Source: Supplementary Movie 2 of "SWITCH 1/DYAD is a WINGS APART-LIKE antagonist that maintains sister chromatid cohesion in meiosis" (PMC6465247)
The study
The authors examine how cohesin, the ring-like complex that holds sister chromatids together, is regulated during meiosis in Arabidopsis thaliana. They use live imaging of fluorescent reporters in wild-type and mutant plants, together with protein interaction assays.

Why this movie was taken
It follows cohesin in male meiocytes inside an anther of the wapl1 wapl2 double mutant, which lacks both Arabidopsis homologs of the cohesin regulator WAPL. A separate movie shows the wild type. Green is REC8-GFP, a functional reporter for the meiotic kleisin subunit of cohesin. The paper does not say what the green signal outside the meiocytes is. Single panel, confocal live imaging of a dissected flower bud. Filming starts at leptotene, one frame every 30 min. The printed clock runs from -1380 to 0 min (23 h; the supplement says 25 h); in the paper's quantification, time 0 is metaphase I. Scale bar 10 µm.

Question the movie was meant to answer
In meiocytes without WAPL, where is the REC8-GFP signal, and how, if at all, do its distribution and intensity change over the recording?

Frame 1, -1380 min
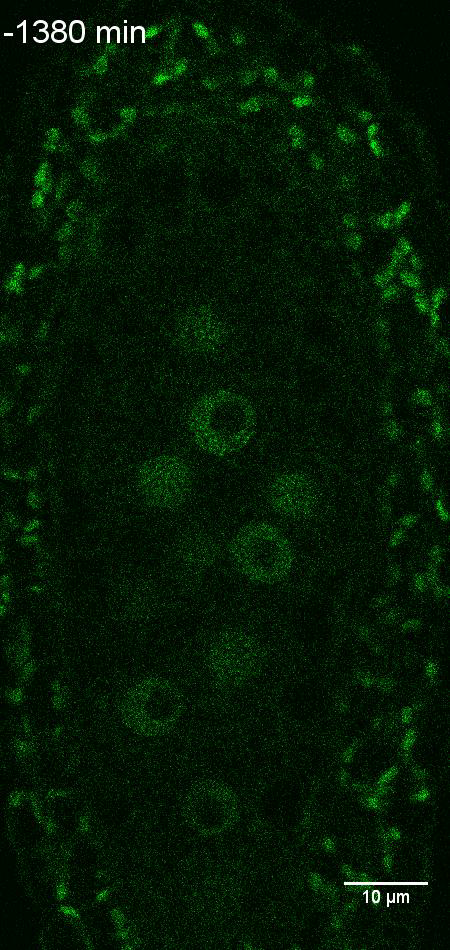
Male meiocytes fill the centre of this anther lobe, surrounded by the tapetum that nourishes them and by the outer wall layers. Before meiosis, each meiocyte replicates its DNA and loads cohesin, whose REC8 kleisin closes the ring around sister chromatids and helps build the chromosome axis for pairing and recombination. In other work, two routes take cohesin off chromosomes: WAPL opens the ring without cutting it, mostly during prophase, and separase cleaves REC8 at anaphase I, while shugoshin protects the centromeric pool until meiosis II. These plants lack both WAPL homologs, so the movie tests how much REC8 stays on chromosomes up to metaphase I when the first route is missing.

At leptotene, REC8-GFP is confined to the meiocyte nuclei, with little above background in their cytoplasm. It fills the nucleoplasm in a faint, finely grained pattern and leaves out the large nucleolus, so nuclei cut through the middle appear as rings about 7 µm across, while solid discs are probably nuclei cut above or below it. Separate axes are not resolved, so bound and free REC8 cannot be told apart. The brighter bodies, about 2 µm long, in the wall cells are probably autofluorescent plastids, since REC8 is not expected there.

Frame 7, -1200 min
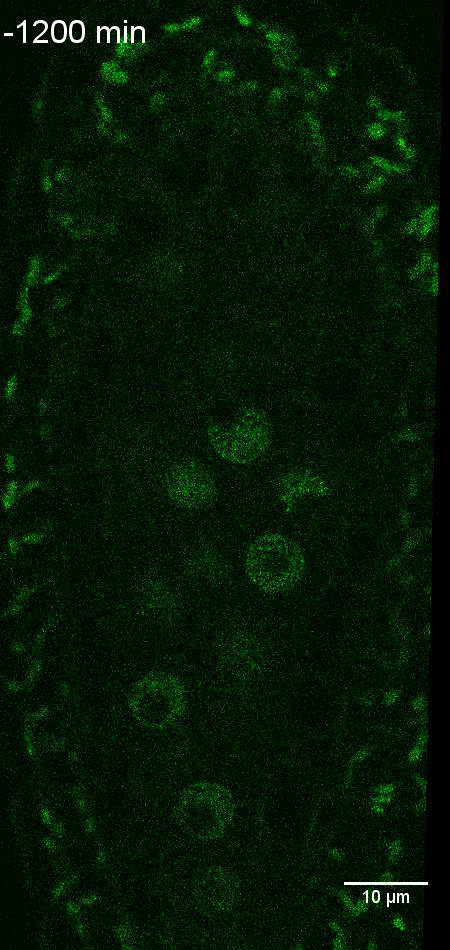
The meiocytes keep REC8 on their chromatin as prophase advances, and nuclear organisation is beginning to change. In several nuclei the REC8-free nucleolus no longer sits in the middle. In the last hour, some nuclei show a bite open to their edge, and one appears as only an irregular patch, while others remain closed rings around a central nucleolus. In wild-type Arabidopsis meiocytes, the nucleolus moves to the nuclear periphery during early prophase as chromosome axes form, so these cells are probably making that move, not quite in step. The focal plane shifts between frames, so some of the bites may be oblique cuts through nuclei whose nucleolus was already off-centre.

REC8-GFP remains nuclear, with no clear loss or build-up in the cytoplasm, and its texture looks slightly coarser in some nuclei, perhaps as axes condense. WAPL removal would not necessarily be expected this early, so the steady signal does not yet reveal an effect of the mutations.

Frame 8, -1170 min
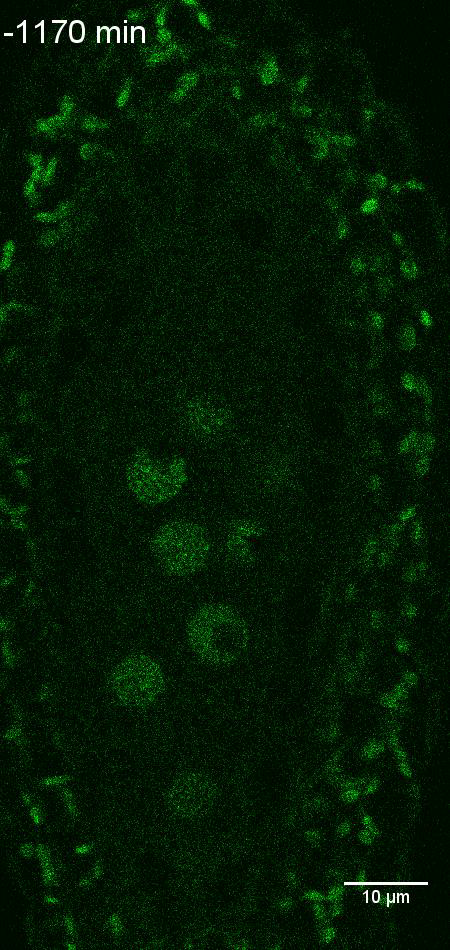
The meiocytes are still in early prophase and keep REC8 in the nucleus, and more of them now show a nucleolus that reaches the nuclear edge. The anther has slipped by almost 4 µm and the section has changed depth, but the same cells can be matched by their arrangement. A nucleus that was a closed ring around its nucleolus 30 min ago is now a small crescent open on one side, and a neighbour that was a full disc now has a deep notch. Both fit a nucleolus lying near the edge and met at a different level, so they do not show it moving within this half hour.

The clearest displaced nucleolus, with only a thin rim of REC8 on one side and a thick mass of chromatin opposite, sits in a nucleus that was just an out-of-focus haze at -1200 min. Its nucleolus may already have been off-centre then.

REC8-GFP shows no fall in these nuclei or rise in their cytoplasm, and its fine grain does not yet resolve into axes. Cohesin is therefore being kept in the nucleus while nuclear organisation changes, but nothing here yet separates the mutant from normal early prophase.

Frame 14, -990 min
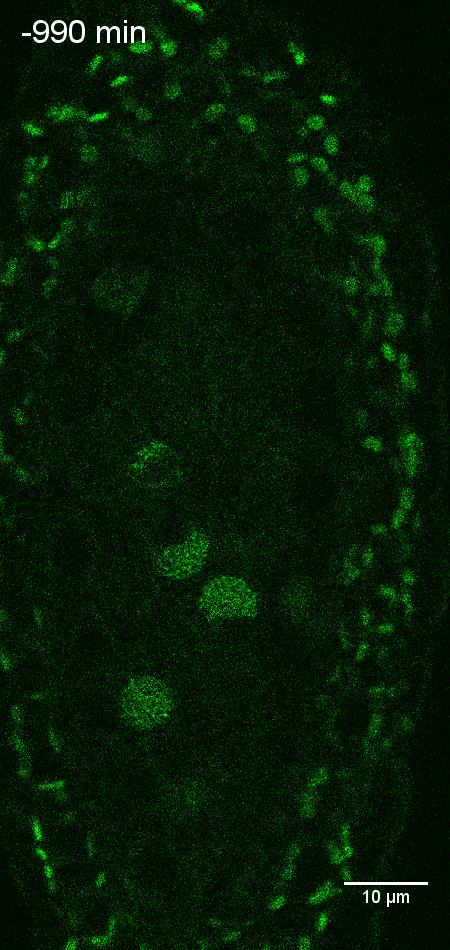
The meiocytes have gathered REC8-bearing chromatin on one side of an off-centre nucleolus, probably moving from leptotene towards zygotene, and REC8 is still building up in their nuclei. The nucleus that kept a thin rim of REC8 around its nucleolus later opens into a C-shape, then appears as a mass cut off flat on one side; its upper neighbour becomes notched and bean-shaped. The cells are not in step, because a lower nucleus still shows a closed ring around its nucleolus at -1080 min. Its solid disc now may be only a different optical section.

REC8 also looks coarser, with short strand-like streaks in one upper nucleus, as expected if cohesin is being organised along condensing axes. The brightest nuclei gain about a third in signal per area, gradually over these three hours, while the wall plastids do not brighten. Their cross-section shrinks only slightly, so compaction probably explains part of the gain and continued REC8 accumulation the rest. Their cytoplasm stays near background. Wild-type nuclei in this study's companion recording also brighten during early prophase, so the gain does not reveal an effect of losing WAPL.

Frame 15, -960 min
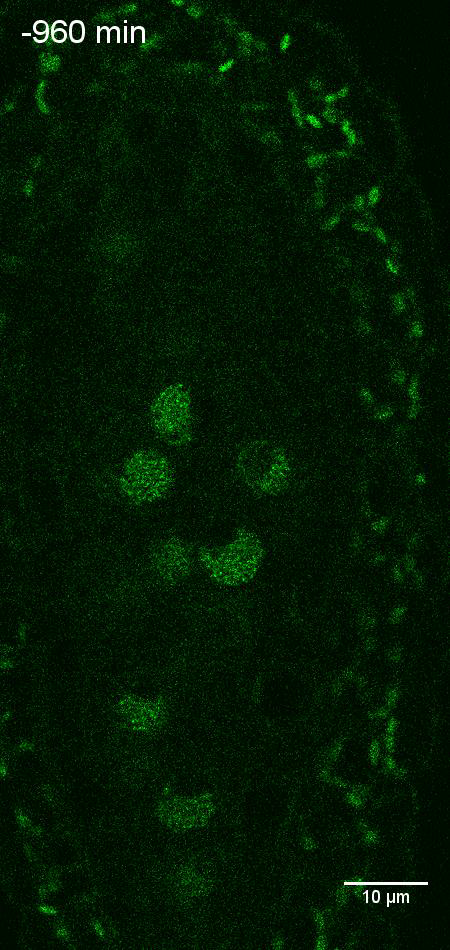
The meiocytes keep REC8 in their nuclei, and the off-centre nucleolus now looks like a shared feature of this stage. The optical section has moved, so the extra nuclei came into view rather than switching on REC8, and most cells cannot be matched to those seen 30 min ago. This new sample is still useful. One nucleus has its REC8-bearing chromatin gathered into a thick crescent, with only a faint rim enclosing the nucleolus, and a neighbour is deeply notched, as expected if its nucleolus lies in the gap. Such shapes at a second level make oblique cutting alone a less likely explanation.

The chromatin masses face different ways, so each nucleus probably sets its own polarity. Their REC8 is granular, with a few brighter clumps in the crescent, but continuous axes are not resolved. Cytoplasmic signal remains near background. Retention at this stage, probably leptotene to zygotene, still cannot be credited to the loss of WAPL.

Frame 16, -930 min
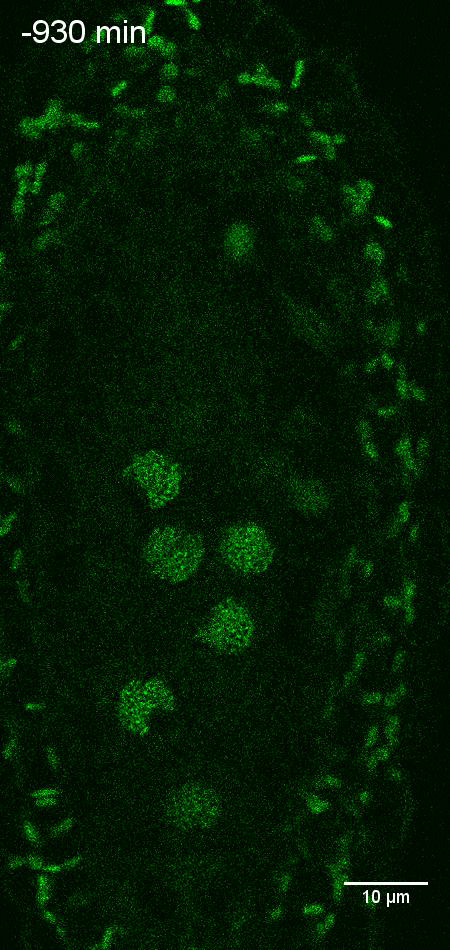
The meiocytes still hold REC8 in their nuclei, and the signal there is now probably being drawn into axes. In several nuclei REC8-GFP forms a tighter mesh of bright specks and short streaks separated by darker gaps, as expected where condensing axes are cut at many angles. Image noise has a similar grain, so continuous threads still cannot be claimed.

The section has shifted again, so the crescents seen 30 min ago have not necessarily rounded up. Most nuclei now appear as nearly full discs 6–7 µm across, one has a deep open notch, and none is a clear closed ring. An off-centre nucleolus would give this mix, because many cuts would pass through chromatin alone.

The nuclei look somewhat brighter, but a better focal plane could explain that. With cytoplasm near background, there is no sign of REC8 loss, though wild-type cells might also retain it at this stage.

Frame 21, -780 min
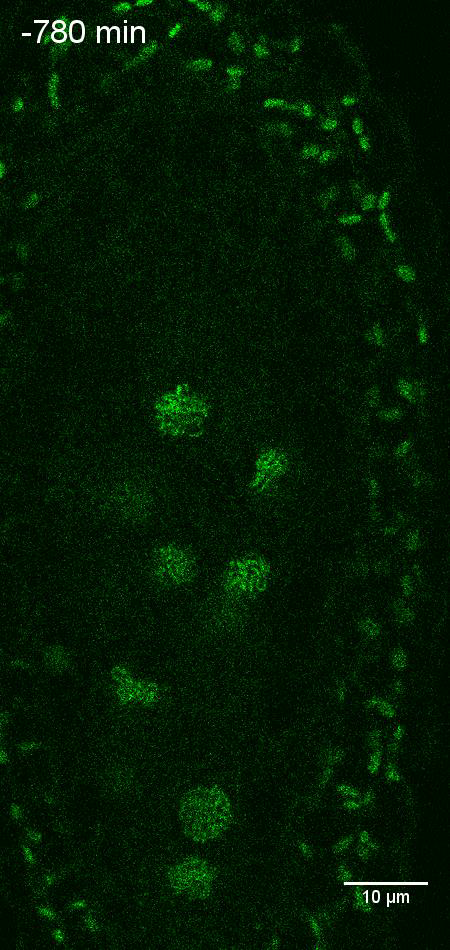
The meiocytes have now visibly organised REC8 into threads, the first good evidence in this movie that cohesin is arranged along chromosome axes. Over the interval the granular mesh coarsens unevenly, and by -780 min several nuclei contain curved, worm-like strands separated by dark gaps, clearest in the uppermost nucleus and one near the centre. These cells are probably in zygotene or approaching pachytene, when homologous axes are brought together by synapsis. Whether a strand is one axis or two paired ones cannot be resolved, and a lower nucleus still looks finely granular, through asynchrony or a different focal depth.

One meiocyte's nucleus changes from notched crescent to full disc and back to notched within two hours. That is too reversible for a developmental change, and fits an off-centre nucleolus met by changing cuts or a rotating nucleus.

The meiocytes' cytoplasm stays near background. REC8 is therefore being reorganised rather than visibly lost, but the thread pattern is also expected in wild type at this stage.

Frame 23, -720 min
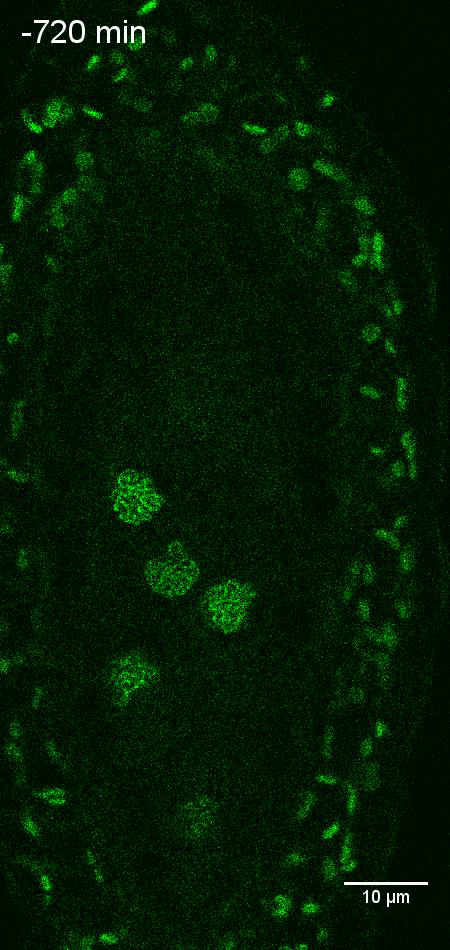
The meiocytes keep REC8 on thread-like axes, and this organisation now looks common to most of the nuclei in good focus. Their strands turn and cross through nuclei about 6 µm wide, separated by dark gaps, as expected of long axes folded into a small volume in zygotene or pachytene. The gaps suggest that much of the REC8 is chromatin-bound, with little free in the nucleoplasm. Paired and unpaired axes still cannot be told apart.

At -750 min one nucleus is a thin crescent and the uppermost is split by a dark band, probably where its nucleolus or another chromatin-poor region was cut. By -720 min the section has moved, so the fewer nuclei do not mean cells have lost REC8. One nucleus carries a small lobe, about 2 µm across, perhaps a chromatin loop beside the nucleolus.

The cytoplasm stays near background and the in-focus nuclei remain bright, so REC8 shows no sign of loss. Without the wild type at this stage, that retention cannot yet be credited to missing WAPL.

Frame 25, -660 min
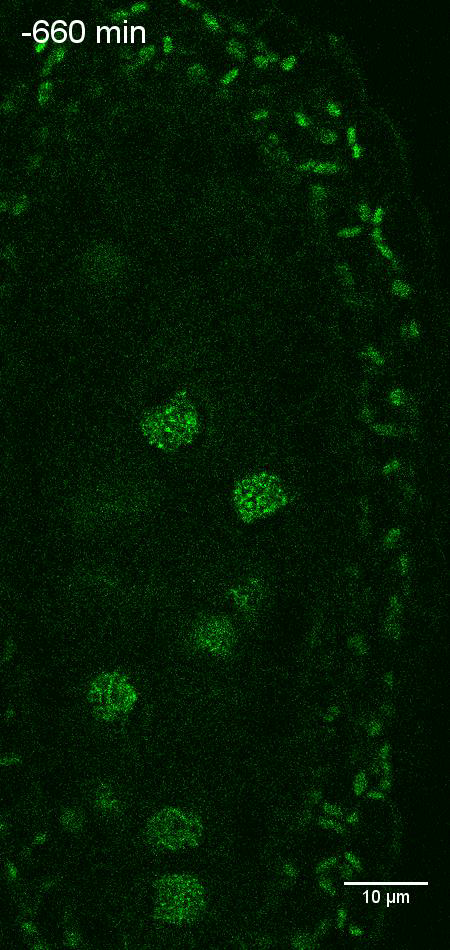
The meiocytes still hold REC8 on their chromosome axes, and in the best-focused nuclei the strands look more distinct. Over the first 30 min, while the same three nuclei can be followed, the uppermost one shows bolder curved strands around larger dark gaps, whereas its two neighbours stay finer and dimmer. Axis shortening or synapsis in late zygotene to pachytene could produce this, but so could unequal focal depth.

By -660 min the section has moved and mostly other cells are in view. One nucleus shows bright specks and short loops, probably axes cut end-on, and another has long, nearly parallel strands. These lie about 1 µm apart, too far for two synapsed axes, so they are probably separate or folded chromosomes, and any synapsed pair would look like a single strand here.

The small chromatin lobe seen at -720 min is gone 30 min later, so it was probably an edge of the nucleus caught by that section. Cytoplasmic REC8 remains near background, with no sign of release from the nucleus.

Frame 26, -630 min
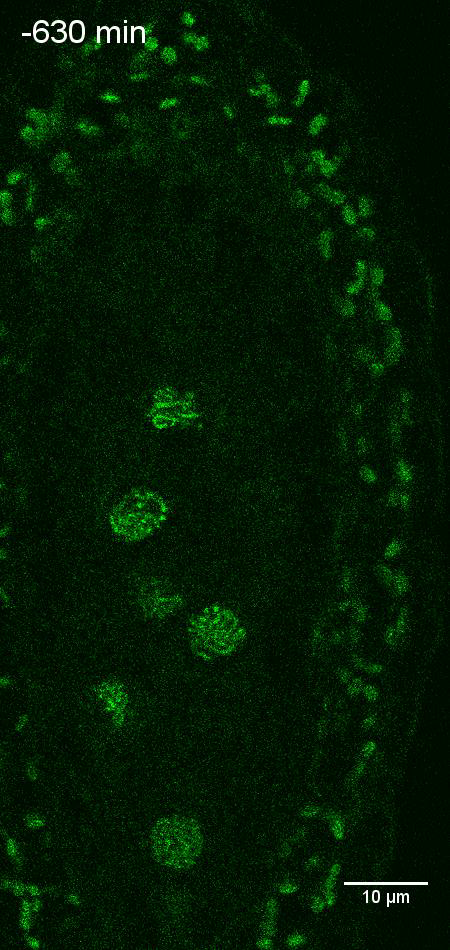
The meiocytes now show REC8 on unmistakably continuous axes. In the uppermost nucleus, strands about 4–5 µm long run side by side and one curves into a loop, with dark space between them. Such sharp gaps suggest that most REC8 there is chromatin-bound, as expected in late zygotene or pachytene. The section has moved again, so these strands were probably cut along their length rather than newly assembled within 30 min.

The neighbouring strands again lie roughly 1 µm apart, whereas synapsed axes in other work sit only 0.1–0.2 µm apart, below this microscope's resolution. They are therefore probably separate or folded chromosomes, and each strand could itself be a synapsed pair.

Another nucleus keeps a thin, beaded rim of REC8 around a gap at its edge, probably part of its nucleolus. Cytoplasmic signal remains near background, so there is still no visible cohesin loss.

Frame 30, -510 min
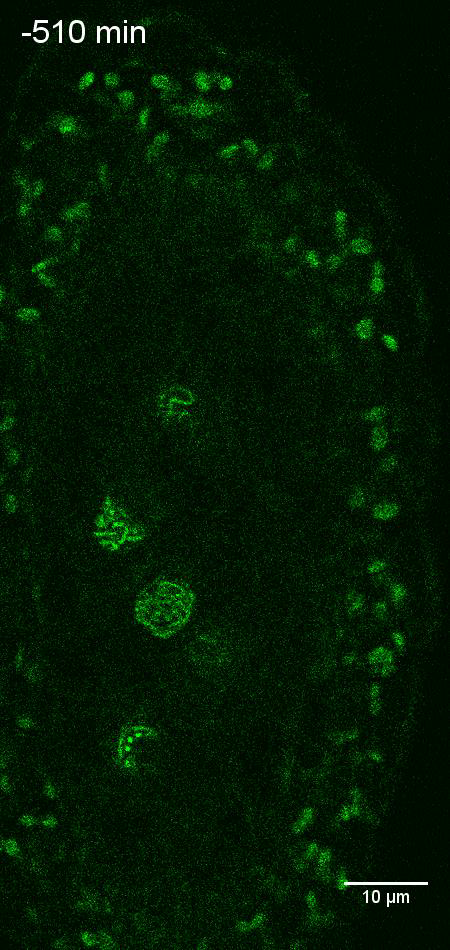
The meiocytes keep REC8 on long axes, probably in late zygotene or pachytene, and threads now emerge in a nucleus that lagged behind. That nucleus, fine-grained and dim beside its neighbour at -600 min, shows distinct strands by -510 min, many following its rim. Its axes probably lie just beneath the nuclear envelope, where plant telomeres are also anchored in other work. Late axis maturation or a better focal plane could explain the change.

Its neighbour shows parallel strands about 5 µm long at -540 min, but speckles 30 min earlier, so its axes were probably cut at a new angle or the nucleus turned. By -510 min it is only a haze, most likely having left the focal plane, since nearby nuclei stay bright.

A lower nucleus goes from a looped disc to a crescent of bright dots, probably end-on axes beside its nucleolus. With cytoplasm near background, there is no clear cohesin release yet.

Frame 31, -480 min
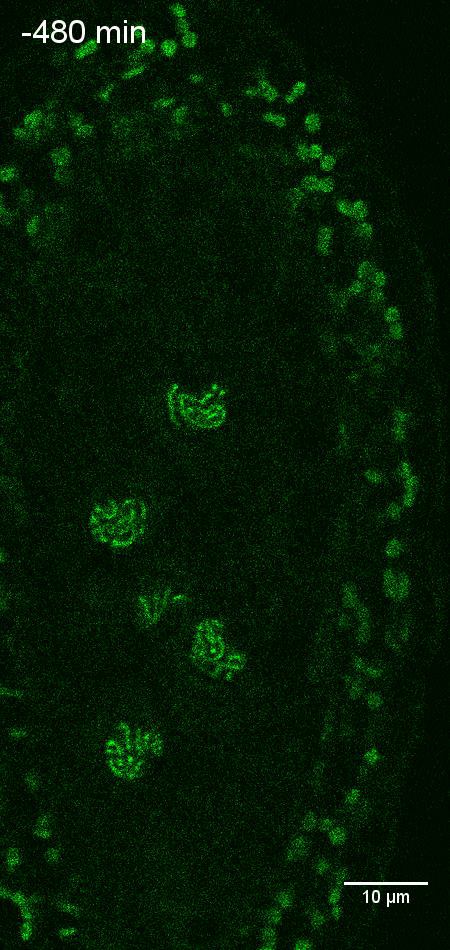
The meiocytes hold REC8 on well-defined axes in every nucleus in view, so they probably now share a late zygotene or pachytene organisation. All five nuclei lie close to their positions 30 min ago, while the wall plastids have changed pattern, so these are probably the same cells cut at another depth.

That new depth tests earlier readings. The nucleus that was only a haze is bright and full of threads again, which supports focus rather than cohesin loss. The crescent of dots is now a broad disc of winding strands, as expected if the dots were axes cut end-on. The neighbour with axes along its rim now shows only a few separate strands, probably because the section grazes its edge.

The strands look somewhat bolder, perhaps through axis shortening or synapsis, though better focus could do the same. The cytoplasm remains near background, and the nuclei are as bright as in the preceding hours. In this study's wild-type recordings, nuclear REC8 has by this clock time fallen to about 40% of its peak. Retention here is therefore a first difference that fits missing WAPL, provided that the two clocks mark the same stages.

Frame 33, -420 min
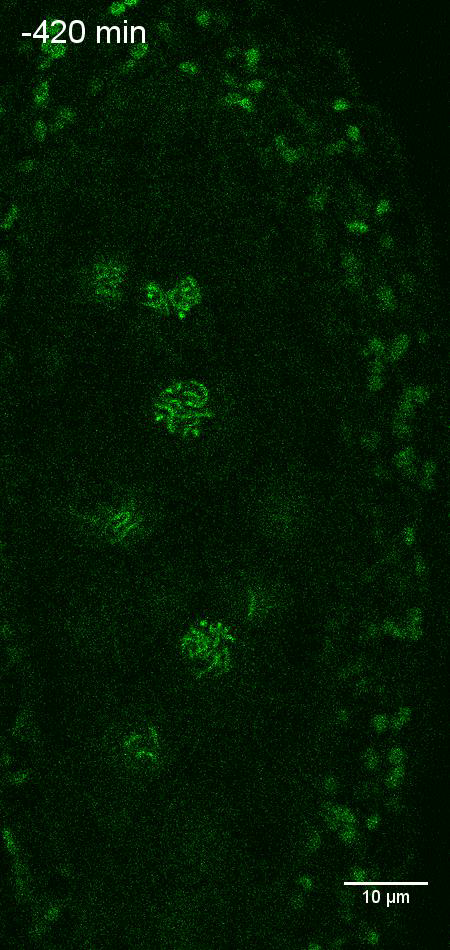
The meiocytes keep REC8 on long, continuous axes, now visible for about six hours, as expected of a lengthy pachytene-like stage. At -450 min the nucleus that had shown only a few strands fills out into a threaded disc, so the section had indeed been grazing its edge.

The uppermost of the five nuclei narrows to a C of bright dots and short strands, then by -420 min is a full disc of curved threads. Its axes were probably cut around the nucleolus and then through chromatin alone, although the nucleus may also have turned.

By -420 min the section has moved, bringing in a two-lobed nucleus whose strands meet at a narrow waist, perhaps pinched by its nucleolus, or two touching nuclei. Several others shrink to faint streaks, but neighbours stay bright and the wall plastids have dimmed too, so focus explains this better than cohesin removal. Cytoplasmic signal remains near background. Wild-type nuclei in this study are down to about a third of their peak at this time, so the bright axes here look like cohesin that WAPL would otherwise have begun to remove.

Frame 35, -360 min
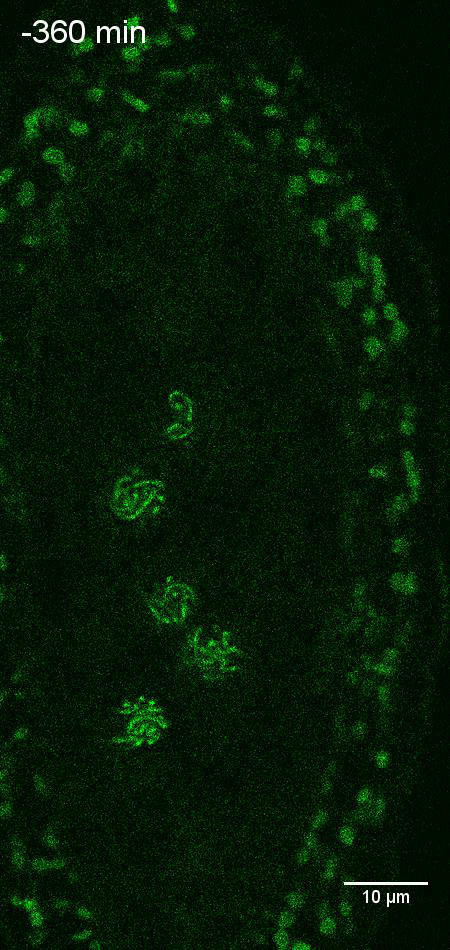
The meiocytes still carry REC8 along whole chromosome axes six hours before metaphase I, with no visible sign of release or of diplotene-like opening. At -390 min the two-lobed nucleus fills in as a single threaded disc over the same span. It was therefore probably one nucleus indented by its nucleolus, not two touching nuclei. Its neighbour gains a deep notch, as expected if the section now crosses its nucleolus.

By -360 min the anther and section have shifted, so cell identities are uncertain. One nucleus has long, smooth strands curling around one another in a whorl, and another shows only a thin hooked strand with a short curve below it, together about 6 µm tall, probably axes running along the nuclear edge. Such smooth, thick threads fit synapsed pachytene axes, though pairing remains unresolved.

The strands stay bright against dark gaps, and cytoplasmic signal stays near background. The best nuclei keep about nine tenths of the signal they had earlier in pachytene. Wild-type nuclei in this study retain only about a fifth to a quarter of their peak by now, so prophase removal is well advanced there and not evident here.

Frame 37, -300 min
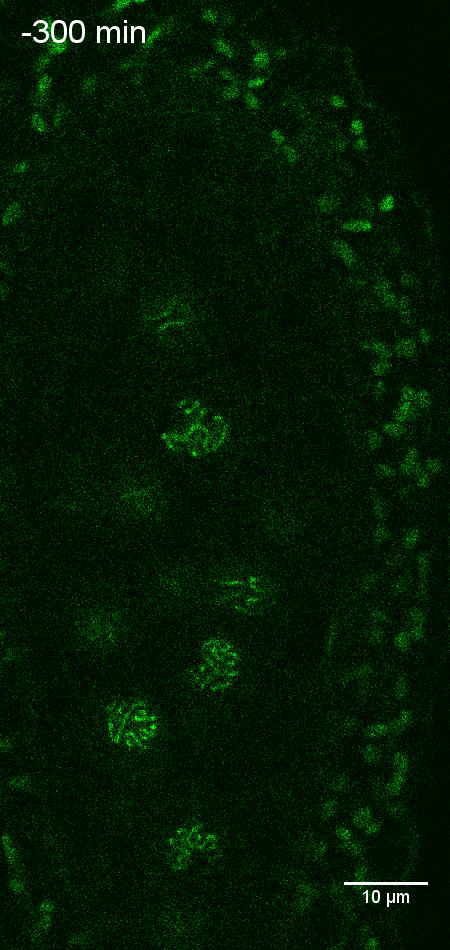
The meiocytes still hold REC8 along their chromosome axes five hours before metaphase I, with no clear step into diplotene or release of cohesin. The nucleus that had shown only a hooked strand fills into a threaded disc about 6 µm wide by -330 min. This supports the reading that the section had grazed an axis at its edge, rather than that most of its REC8 was gone. By -300 min it is broader and open on one side, probably where its nucleolus lies.

The lowest of the earlier nuclei appears as a disc of bright dots, then as one of longer streaks, as expected if the same axes are cut across and then along their length. The whorled nucleus shrinks to a small star of strands and then a haze, while others stay bright, so loss of focus explains it better than cohesin removal.

Nuclei remain compact and round, without separate condensed bivalents, and the cytoplasm stays near background. This fits a persisting pachytene-like stage, though early diplotene cannot be excluded.

